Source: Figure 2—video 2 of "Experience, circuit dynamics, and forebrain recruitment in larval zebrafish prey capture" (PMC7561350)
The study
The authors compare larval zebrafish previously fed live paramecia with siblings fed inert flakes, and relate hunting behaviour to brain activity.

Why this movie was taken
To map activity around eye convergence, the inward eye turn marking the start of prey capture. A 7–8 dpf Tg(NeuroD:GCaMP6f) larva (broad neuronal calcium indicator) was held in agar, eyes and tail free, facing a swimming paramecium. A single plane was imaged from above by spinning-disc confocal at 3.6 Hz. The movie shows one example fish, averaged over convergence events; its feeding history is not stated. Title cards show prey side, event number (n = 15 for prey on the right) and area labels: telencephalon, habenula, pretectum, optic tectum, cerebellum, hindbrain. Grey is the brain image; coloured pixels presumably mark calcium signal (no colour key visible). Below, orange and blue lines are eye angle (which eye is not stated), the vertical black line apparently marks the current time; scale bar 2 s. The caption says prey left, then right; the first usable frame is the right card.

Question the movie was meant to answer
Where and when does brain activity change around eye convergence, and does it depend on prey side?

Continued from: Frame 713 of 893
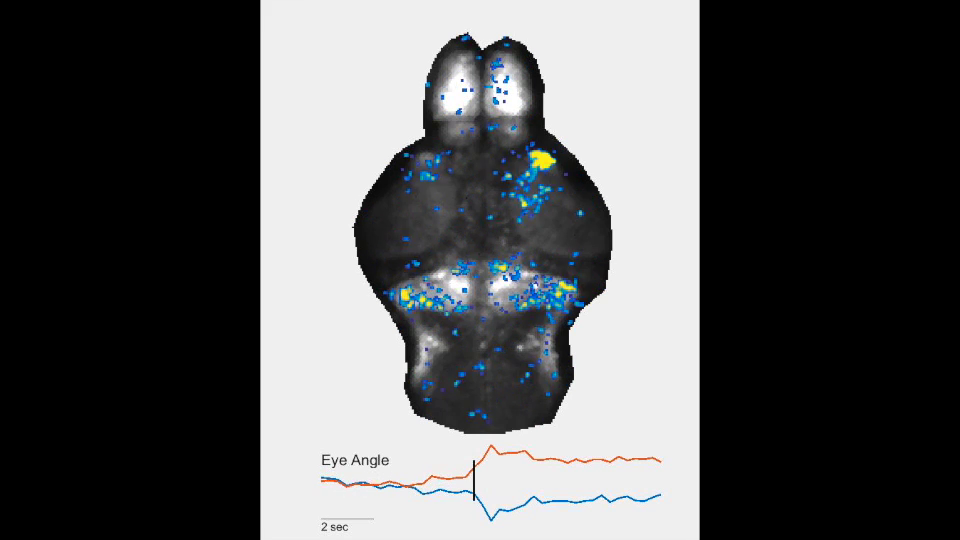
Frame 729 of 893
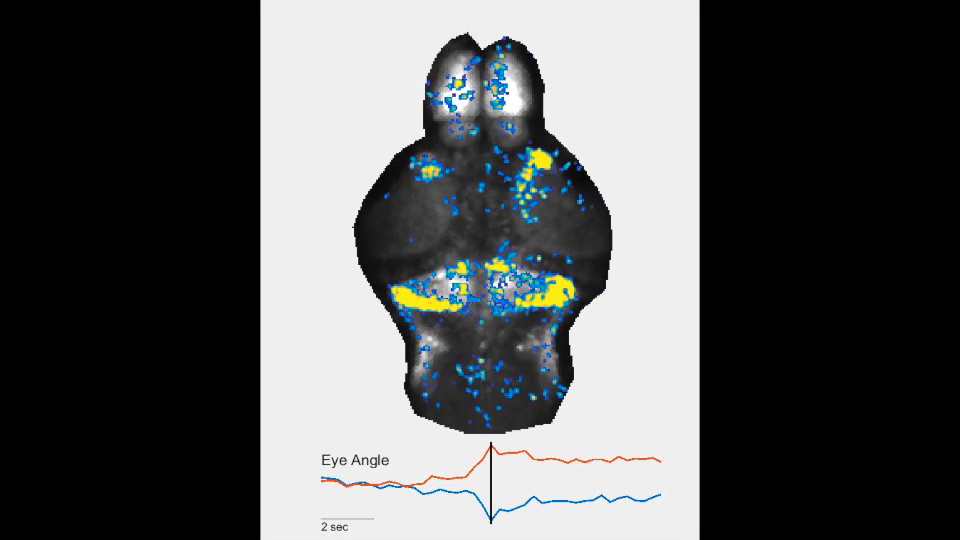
The larva reaches peak convergence with its cerebellum strongly engaged on both sides. Over about 0.6 s, caudolateral calcium grows from patches into near-continuous bands and the anterior midline clusters strengthen, as they did for right-side prey. Recruitment that tracks the turn regardless of prey side supports a movement-related signal, probably in granule cells, though GCaMP accumulation exaggerates its late growth.

The right anterior, possibly pretectal, patch grows a little more and then levels off. The caudomedial right tectal group re-intensifies into a chain behind the patch, so these neurons probably receive new drive around the turn. A smaller left anterior patch now rises too. Inward rotation may bring prey into the right eye's view, although commissural input or a motor-related signal could also recruit it. The right still dominates, matching crossed input, but a command to turn toward the prey could share that side.

Telencephalic signals increase several-fold in both lobes, as they also did around the right-prey turn, and weak ones gather in the midline hindbrain. The repetition makes chance less likely and could reflect arousal or motor activity, but movement of the bright forebrain remains possible.

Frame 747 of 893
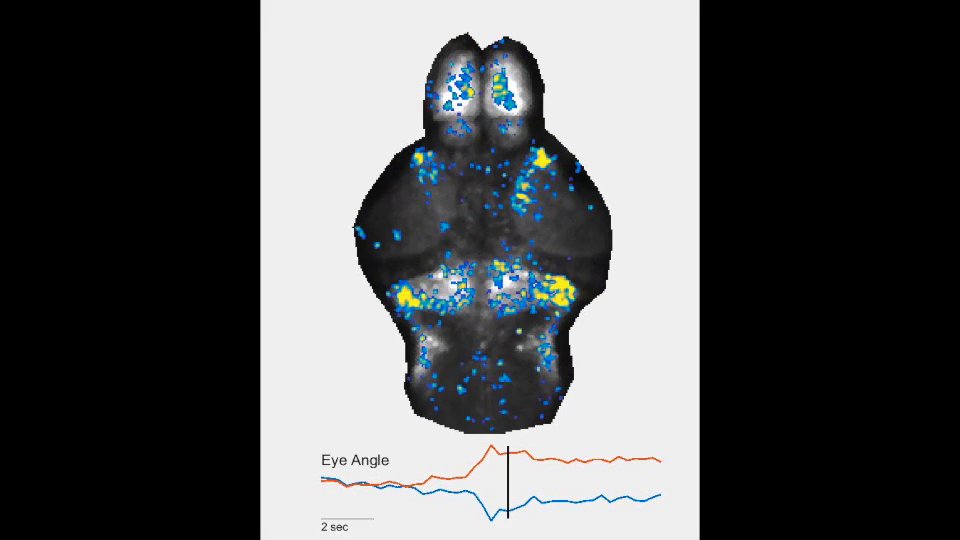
The larva now holds its eyes inward after a small step back from the peak, and its cerebellar response is already fading. Within 0.6 s the caudolateral bands retreat to their lateral ends, leaving more on the right, and the anterior midline clusters shrink. As with right-side prey, strong calcium falls while the eyes stay largely converged, so these neurons probably fired mostly around the turn, and indicator decay accounts for much of what remains.

The right anterior, possibly pretectal, patch persists but its strong core shrinks to just over half. The caudomedial tectal chain behind it thins, then keeps a small bright group at its caudal end, suggesting some continued drive. The left anterior cluster loses much of its core, but weaker signals still cover as wide an area as before and a small bright spot returns, so its recruitment has not clearly ended.

Lateral hindbrain signals emerge after the peak on both sides, slightly more on the right. This is a weak hint of the swapped bias that steering would predict, but edge movement could mimic it. Telencephalic signals persist in both lobes, making single-image noise less likely but not excluding tissue shift.

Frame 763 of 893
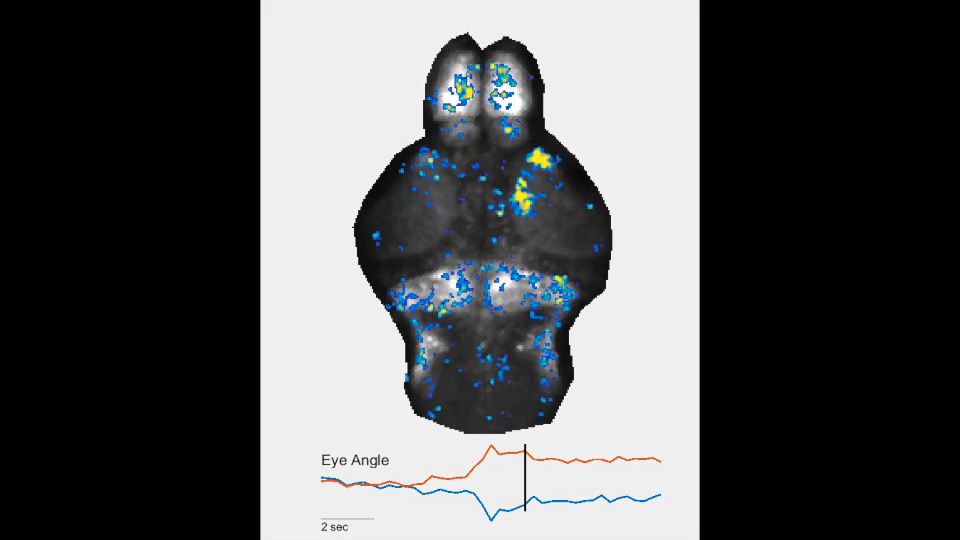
The larva keeps about three-quarters of its peak convergence about 1.3 s after the peak, and its right visual areas gain strong activity as its cerebellum quiets. The right caudomedial tectal group fills in from scattered patches to a compact, strong cluster, and the anterior, possibly pretectal, patch stays strong. Growth cannot be indicator decay, so these neurons receive new drive, probably from prey still in view. Recurrent input could add to it: in other larval zebrafish work, nucleus isthmi neurons become active at or soon after convergence and are needed to sustain hunting, perhaps through feedback to tectum and pretectum (PMC6557330).

The pair mirrors the two left clusters at a similar time for right-side prey, supporting reproducible populations on the side opposite the prey. The left anterior tectum weakens to scattered pixels but is not silent.

Caudolateral cerebellar calcium breaks up on both sides with little further eye relaxation, again tracking movement more than posture. The lateral hindbrain's right bias does not hold, weakening the steering hint. Telencephalic signals persist but reorganise without clear growth.

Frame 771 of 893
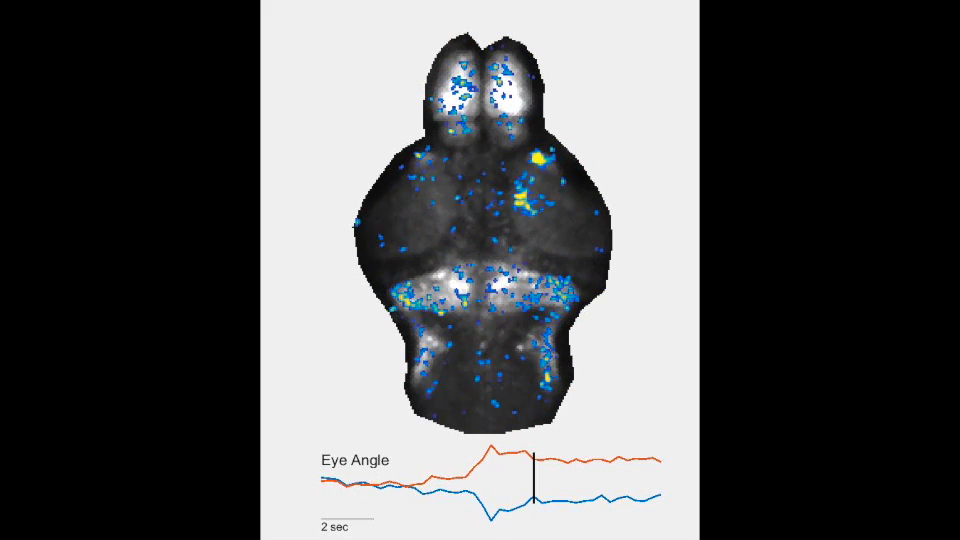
The larva relaxes its eyes to about 55% of peak convergence, onto the long plateau, about 1.6 s after the peak, as its right visual response starts to shrink. The caudomedial tectal group loses much of its strong core within one image, while the anterior, possibly pretectal, patch shrinks but stays compact and strong. The left pair behaved the same way at this delay for right-side prey, so fresh drive to the caudomedial neurons is probably brief and the anterior population longer-lasting. The change coincides with the eye step, so shifted visual input could contribute, although one image cannot show a lasting decline.

The cerebellum hardly responds to this relaxation: weak caudolateral signals neither grow nor fade clearly on either side. If these neurons signal movement, they follow the inward turn far more than this smaller outward one, although slow residual calcium could hide a weak response. The lateral hindbrain again favours the right, but the bias remains unstable. The telencephalic clusters lose their strong cores yet still cover much more of both lobes than before the turn, so the forebrain increase is weakening rather than over.

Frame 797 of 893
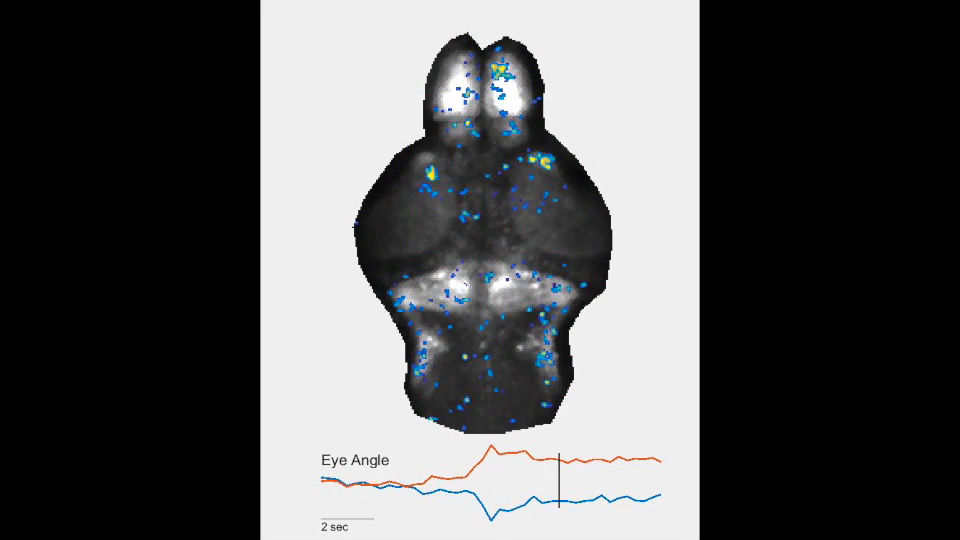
The larva holds its eyes on the converged plateau, about 2.6 s after the peak, while its visual activity becomes more bilateral. The right caudomedial tectal group breaks into scattered pixels within one image and keeps fading, confirming that its drive was brief. The right anterior, possibly pretectal, patch fragments but persists, again the longer-lasting population.

The left anterior tectum, which had weakened since the turn, now responds again: weak signals gather into a strong, compact cluster over about 0.6 s, then shrink. That rise requires new drive without a matching eye movement. Prey may have crossed into the right eye's view, or commissural or recurrent input may have recruited these neurons, though one or two of the nine events could dominate.

The cerebellum falls to about a fifth of its peak area despite held convergence, further separating it from posture. Lateral hindbrain signals even out between sides, again weakening the steering hint. A right telencephalic cluster flares, weakens and partly returns, without a clear link to the eyes.

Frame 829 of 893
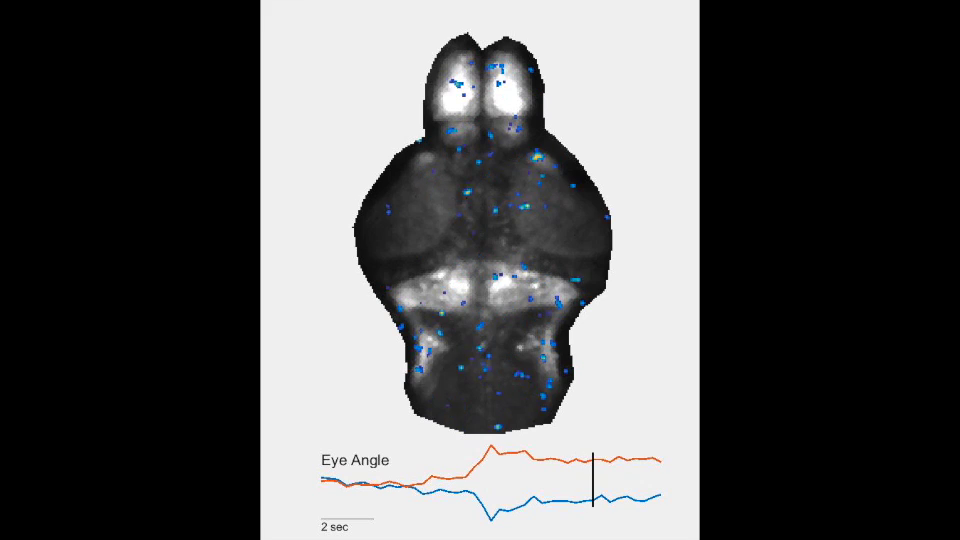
The larva keeps its eyes converged, but its brain response has largely faded by about 3.9 s after the peak. The left anterior tectal cluster shrinks to scattered pixels within about 0.8 s and then disappears, so its second recruitment was brief. The right anterior, possibly pretectal, patch outlasts it: it weakens, brightens once into a compact core, then dwindles to a small spot. That rebound suggests intermittent drive, though one or two of the nine events could cause it.

The visual response therefore falls to one small site while the eyes hold steady, which the right-prey episode could not show so cleanly. Prey may have left effective view, while tonic signals maintain the posture, probably from oculomotor circuits unlabelled or outside this plane.

Only a few pixels recur in the right tectum, so the late caudal cluster is not clearly reproduced. Lateral hindbrain signals thin on both sides despite held convergence, again arguing against eye-holding. The right telencephalic flare fades without an eye change, so it was probably unrelated to posture.

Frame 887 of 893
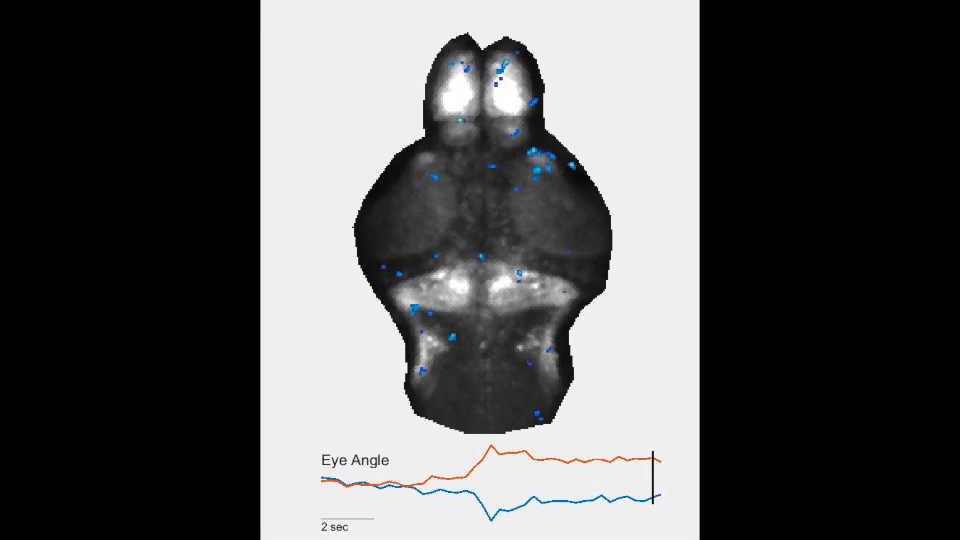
The larva still holds its eyes converged about 6 s after the peak, and its right anterior, possibly pretectal, population has fired again in between. From a small spot it widens weakly, builds into a strong compact cluster by about 4.8-5.2 s, then breaks into scattered pixels within about 1 s. The rise needs new drive, and the quick fall suggests a short burst. With the left anterior tectum quiet and eye angle steady, prey returning to effective view is plausible, though recurrent input or one or two of the nine events could explain it.

Lateral hindbrain signals fill briefly on both sides, then thin, and telencephalic clusters come and go; neither follows the eyes. The cerebellum stays nearly silent.

Across both prey sides, this fish shows anterior tectal and pretectal activity mainly opposite the prey, longest-lasting at the anterior site, and bilateral cerebellar activity tied to the turn. Crossed visual input is the simplest reason for the side swap, but turn commands could share it. One fish and one plane cannot reveal an effect of feeding history.

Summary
The larva turns sight of prey into a hunting posture: crossed retinal input probably drives visual areas, which engage motor circuits that converge the eyes. Times are from peak convergence in the averaged events, read on the movie's scale bar.

With right-side prey, sparse midbrain signals at about −2.3 s became an anterior tectal/pretectal response, briefly right-sided, then left-dominant at the turn. The caudolateral and anterior-midline cerebellum rose bilaterally, then faded over 1–3 s, its strong signal faster than the eyes relaxed. The left lateral hindbrain stayed active for several seconds. A left caudal tectal cluster appeared near 3.3 s, and the left midbrain was nearly silent by 6 s.

With left-side prey, a right tectal cluster appeared at −4.2 s, and the anterior, possibly pretectal, site built up before the main turn. The cerebellum again rose bilaterally at the turn and soon faded. The eyes stayed at somewhat over half of peak convergence. The left anterior tectum joined at the peak and again near 2.3–2.6 s, and the right anterior site fired again near 5 s. Telencephalic signals rose in both lobes at both turns.

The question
The movie answers this partly. Activity changes mainly in the anterior tectum/pretectal region and cerebellum, more weakly in the hindbrain and telencephalon. Visual signals precede the turn, clearly for left-side prey (frames 671, 713), although a small early convergence overlaps part of that lead, and less so for right-side prey (247, 297). The cerebellum rises around the turn and fades while the eyes stay converged.

Prey side matters in visual areas: the dominant side is left for right-side prey (331) and right for left-side prey (747). The cerebellum is roughly bilateral for both. The lateral hindbrain is strongly left-biased for right-side prey (331, 389) but has only a weak, unstable right bias for left-side prey. Telencephalic signals show no clear side effect.

The side swap fits crossed visual input but also turn commands: pretectal hunting-initiation neurons lie mostly opposite the tail turn (PMC6783268), and tail movement is not shown. In a single-trial companion movie, right-side prey accompanies left pretectal and tectal activity with the cerebellum nearly silent and the left eye not turned in, favouring a visual contribution.

One fish, one plane, unequal event numbers and no statistics leave generality, cell identity and causality open.

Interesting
1. Anterior and caudomedial visual clusters behave differently: the anterior site lasts longer on the side opposite the prey, both times. It lies level with the pretectum label and may track prey or carry a hunting command, while caudomedial tectal neurons respond in shorter bouts. Moderately sure. Test with volumetric imaging registered to an atlas, comparing trials with and without convergence, then ablate each group.

2. Cerebellar calcium falls to about a fifth of its area or less while the eyes hold a plateau for left-side prey, so these neurons, probably granule cells, may signal movement rather than posture. Fairly sure of the timing, less of its meaning; command, feedback and tail movement are not separated. Test with faster imaging, tail tracking and paralysed fictive hunting.

3. With left-side prey, the left anterior tectum near 2.3–2.6 s and the right anterior site near 5 s fire again without a matching eye movement. Prey may re-enter effective view, or recurrent or commissural input may reactivate them. Low confidence, since one or two of nine events could dominate. Test by examining single events with prey position, and by removing virtual prey after convergence.

